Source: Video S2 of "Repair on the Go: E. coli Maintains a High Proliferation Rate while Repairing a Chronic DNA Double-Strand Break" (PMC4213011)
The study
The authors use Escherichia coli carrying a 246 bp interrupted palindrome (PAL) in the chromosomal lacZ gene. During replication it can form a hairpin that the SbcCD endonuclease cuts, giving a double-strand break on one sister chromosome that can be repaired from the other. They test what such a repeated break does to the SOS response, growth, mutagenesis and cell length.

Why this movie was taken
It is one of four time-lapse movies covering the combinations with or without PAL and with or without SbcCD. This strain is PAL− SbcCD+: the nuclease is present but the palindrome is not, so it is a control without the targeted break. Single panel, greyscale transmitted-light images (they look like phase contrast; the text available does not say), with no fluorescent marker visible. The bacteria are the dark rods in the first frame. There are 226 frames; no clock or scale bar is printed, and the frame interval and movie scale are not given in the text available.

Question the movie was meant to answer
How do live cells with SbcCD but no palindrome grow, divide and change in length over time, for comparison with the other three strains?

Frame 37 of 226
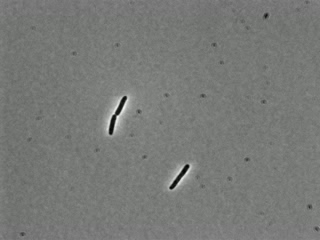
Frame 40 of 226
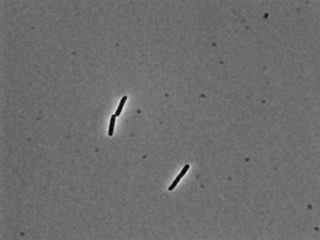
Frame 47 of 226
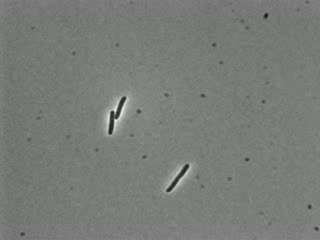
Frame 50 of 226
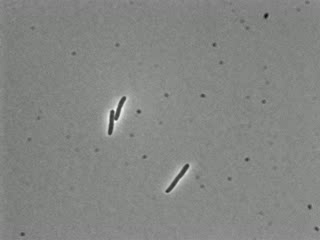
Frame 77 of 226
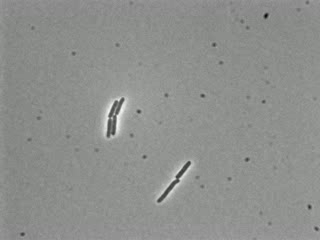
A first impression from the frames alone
An early narrowing never closes and the septum forms beside it. Seen: a shallow waist and bend sits near mid-length from about frame 37-40 and does not deepen. A separate constriction opens at frames 62-65, clearly nearer one pole, and completes into roughly 40:60 daughters at nearly twice the other lineage's division length. Elongation continues throughout. Established: Min and nucleoid occlusion normally keep one mid-cell site, and SulA or delayed segregation can stall divisome assembly. Inference: the first site may be an aborted divisome, abandoned while the cell grew, with a new site chosen between re-segregated nucleoids. A plain bend is the main alternative. It matters because this strain has no engineered break.

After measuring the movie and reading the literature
A bacterium divides beside its first waist
One overlong control E. coli (1 of 8 founder cells measured) carried a shallow mid-cell waist that never deepened and then split about one cell-width nearer one end; whether that waist was ever a division attempt is untested.

First, what could not be tested: nothing in this movie marks the division machinery or the chromosomes, so the cause of what follows is open.

E. coli normally pinch where they first narrow. In 1 of 8 founder cells measured, in the control strain with the nuclease but no palindrome, this did not happen. The cell grew to nearly twice the length at which the neighbouring lineage divides, carrying a shallow waist near its middle.

I measured width along the cell in every frame. From frame 28 to 61 the main waist lies at 46-49% of the length from the upper pole, 12-16% narrower than its flanks. In frame 62 two narrowings coexist, at 41% and 50%. From frame 63 only the 41% site deepens, to 59% of flanking width, while the old site relaxes from 0.85 to 0.91-0.93. The sites are about 3.6 px apart, about one cell width. In the other seven founders shallow and deep sites agree within 0.3 px at the main threshold, though two were already constricting in frame 1, leaving five complete comparisons. Shallow minima are imprecise: at other thresholds three founders gave shifts of 0.7, 1.4 and 2.7 px, the largest with mis-segmentation. Camera dirt and lighting steps do not explain the result.

The upper daughter splits at 58-59% from its outer pole and the lower at 51%. Septa thus lie near 24%, 41% and 71% of the founder; a septum at the waist would have made the upper units equal. But the lower daughter divided at 56-60 px and the upper at 23-27 px, so a tidy four-unit picture does not hold. Nor does the lower daughter repeat the event: its kink and septum coincide.

Was the waist an abandoned attempt? It was present in the first frames, 9% deep, and is one-sided with a sideways jog. I favour an irregular shape in a late-dividing cell (about 55%) over a stalled attempt (about 30%).

The first reader's observation is confirmed, except that the waist predates frame 37. The paper reports lengths only; about 4% of such control cells exceed 8 micrometres, so an overlong control is ordinary. File S1, with the time-lapse results, could not be opened. In the nearest paper I opened, division rings in infection filaments form, vanish and re-form elsewhere, and most first divisions are off-centre. This single unlabelled cell adds a case, not a mechanism. Labelled FtsZ, a late division protein and nucleoids in overlong cells would decide.

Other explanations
1) Inherited irregular shape or bend: favoured, about 55%; see above. A bend with no narrowing is excluded by the 12-16% width loss, but an irregular shape is not. 2) Stalled or abandoned divisome: about 30%; no marker, untested. 3) Same site moved by unequal growth: rejected; both minima exist in frame 62 and the main position steps from 0.48 to 0.41 in 1-2 frames, then stays. 4) Camera dirt, focus or light: illumination steps at frames 40, 47 and 50 do not match frame 62; no dirt on the path in S1 and S3. 5) Spontaneous DNA damage with SulA, or late chromosome segregation: could explain the delay, not specifically the side-step; untestable here. 6) Ordinary imprecision of septum placement in an elongated cell, waist incidental: compatible with everything measured and overlapping with 1.

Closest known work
PMC9233674 (opened, passages; nearest): in uropathogenic E. coli filaments FtsZ rings form, dissociate and re-form elsewhere, often without division, and about 75% of first divisions are off mid-cell. Same: an unused first site (if ours was one) and an off-centre first division. Different: labelled rings in very long infection filaments; they state that a ring that began constricting stayed until late. What is left as new: only that one unlabelled, moderately overlong control cell shows a visible shallow waist with the septum about one cell-width away. PMC5061873 (opened): after FtsZ depletion old potential sites are kept and reused, the opposite of a side-step. Its reference list cites Addinall, Cao and Lutkenhaus 1997 (PMC179250, not available; title only), that the Z ring cannot reoccupy sites once constriction has initiated. PMC4125044 and PMC5345879 (search abstracts only): division placement in cells with altered positioning systems.

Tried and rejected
Against the reading: (a) waist already 9% in frames 1-10 near 0.57; (b) one-sided with a jog; (c) shallow-site positions scatter by up to 0.05 of length in other founders at the main threshold and 0.063 at threshold 0.5, so shallow minima are imprecise; (d) at threshold 0.3 a Video S1 founder shifted 2.7 px, in a run with a length jump to 40 px from mis-segmentation, 0.1 px or less at 0.4 and 0.5; at 0.5 a Video S3 founder shifted 1.4 px and a Video S1 founder 0.7 px; (e) lower daughter divided at 56-60 px, not at one unit; (f) no repeat in that daughter: its kink (about 0.52 by eye, f92) and septum (0.51) coincide. Other: the first multi-founder script missed seven of eight cells and was redone; dirt visibly disturbs one Video S3 founder near frames 13-21. Daughter lengths use hand-drawn paths and are approximate. Centreline offset was uninformative.

